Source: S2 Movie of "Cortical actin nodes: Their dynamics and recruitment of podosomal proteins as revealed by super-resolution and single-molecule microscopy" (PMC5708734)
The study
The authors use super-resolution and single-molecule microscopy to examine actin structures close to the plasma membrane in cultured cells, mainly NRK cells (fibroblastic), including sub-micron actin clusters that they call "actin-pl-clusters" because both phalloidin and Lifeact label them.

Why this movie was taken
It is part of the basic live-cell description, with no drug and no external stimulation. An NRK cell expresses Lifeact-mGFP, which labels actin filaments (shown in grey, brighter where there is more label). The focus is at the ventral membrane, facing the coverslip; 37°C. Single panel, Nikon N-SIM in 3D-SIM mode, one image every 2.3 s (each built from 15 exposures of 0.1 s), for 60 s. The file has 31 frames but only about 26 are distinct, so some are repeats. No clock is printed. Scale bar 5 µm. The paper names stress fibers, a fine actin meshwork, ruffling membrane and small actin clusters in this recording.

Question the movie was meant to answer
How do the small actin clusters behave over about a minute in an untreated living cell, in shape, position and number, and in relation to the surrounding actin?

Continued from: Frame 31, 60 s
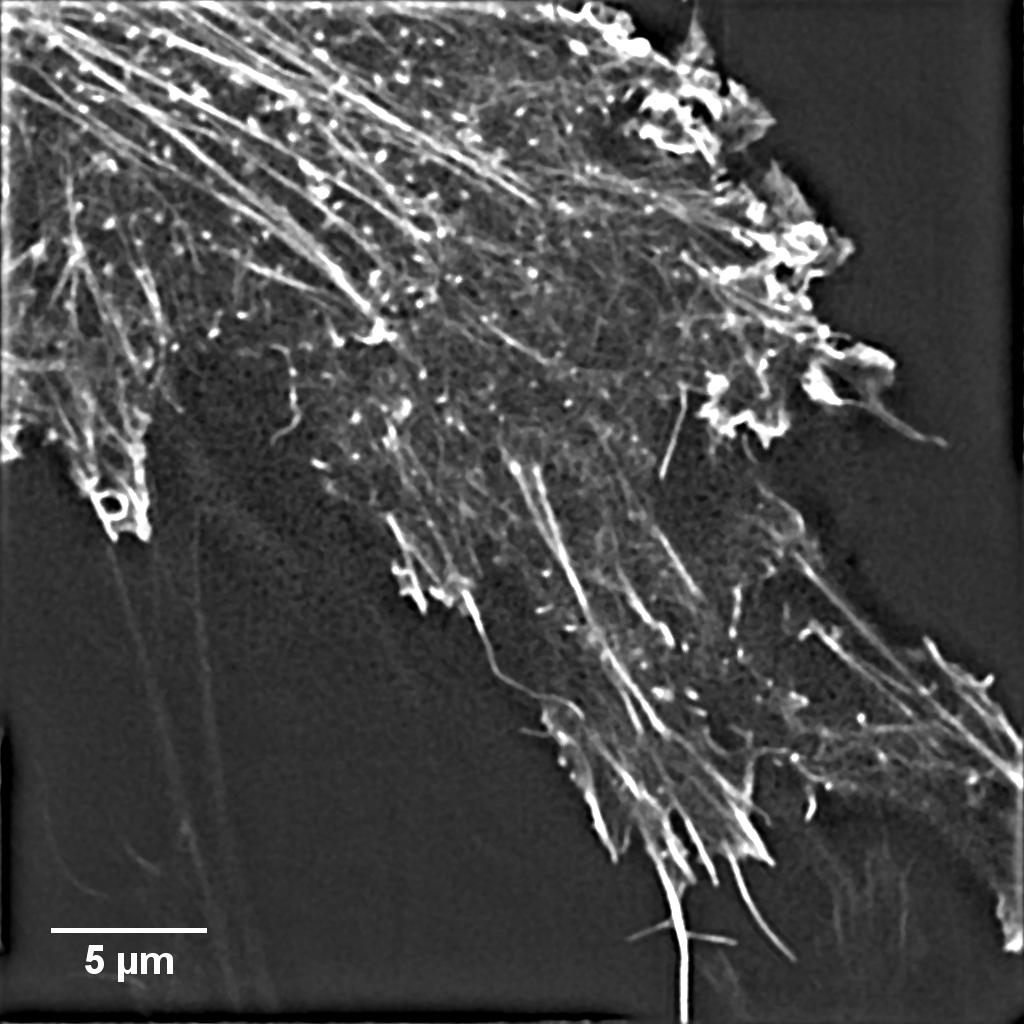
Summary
This untreated NRK cell runs actin networks with very different lifetimes side by side at its ventral membrane. The main stress fibers keep their courses for all 60 s, as expected of crosslinked bundles, probably under tension, although one develops a gap near its end at 41-48 s. Around them, the cell remodels its meshwork and small clusters within seconds. The central group joins into a streak at 14 s, loses about half its signal between 17 and 26 s and nearly vanishes by 31-36 s. A triangular cluster takes shape by 31 s and loosens from 43 s, while thin bundles beside it become clearer. Another thin bundle is continuous only at about 38-41 s and barely traceable by 55 s. At a stress fiber's end, the tip fuses with a cluster by 43 s, and nearby dots join into a curved strand at 55 s that breaks up again by 60 s.

The ruffles refold throughout. The lower one draws back about 0.7 µm, then from 22 s extends a sheet by about 1.5 µm until 38 s, by branched assembly or unfolding. On the opposite side, a process withdraws. Neighbouring clusters change independently, so assembly is probably controlled locally.

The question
The movie answers this largely. Clusters mostly stay in place (typically within about 0.15 µm over 10 s) while they elongate, split, merge or fade. About half of the clusters bright at 0 s can be followed for 7-10 s, a quarter for about 20 s and a few for most of the minute; these are lower limits, because dim or merging clusters are lost. Number shows no net loss. The whole label fades by about 27%, which alone would make clusters look sparser; allowing for it, the count ends within about 5% of its start. Only the central meshwork loses bright clusters, by about a third, mostly in the first 20 s, and a small focus change could contribute. Clusters and thin filaments change together where they touch (31-55 s), which suggests exchange, but Lifeact brightness cannot show filaments passing between them. At 2.3 s per image, faster steps are missed.

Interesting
1. The process at the cell's far edge loses its curled end at 17-22 s and shortens by about 1.5 µm more by 60 s. In the web beside it, a dot at 48 s becomes an arc and then, by 60 s, a ring about 1 µm wide. The process's end takes no part in the ring, so coiling is unlikely; a small ruffle or membrane cup may close there. The shortening and the ring are certain, their link is not. A membrane marker with rapid 3D imaging and a fluid-uptake dye would test this.

2. Actin stays concentrated at one main stress fiber's end from 0 to 60 s, while dots around it merge and scatter, even when a narrow gap separates this actin from the fiber at 43-48 s and again at 60 s. An adhesion may hold the actin in place and promote local assembly. The persistence is clear, the cause a guess. Paxillin co-imaging and formin or Arp2/3 inhibition would test it.

3. A thin actin thread between two extensions is incomplete at 0 s but continuous by 17 s, and it remains at 60 s. It could be a taut edge strung between adhesions or a retraction fiber. Moderately sure it is continuous, since it may simply have come into focus. A membrane marker, laser cutting and myosin II inhibition would separate these.

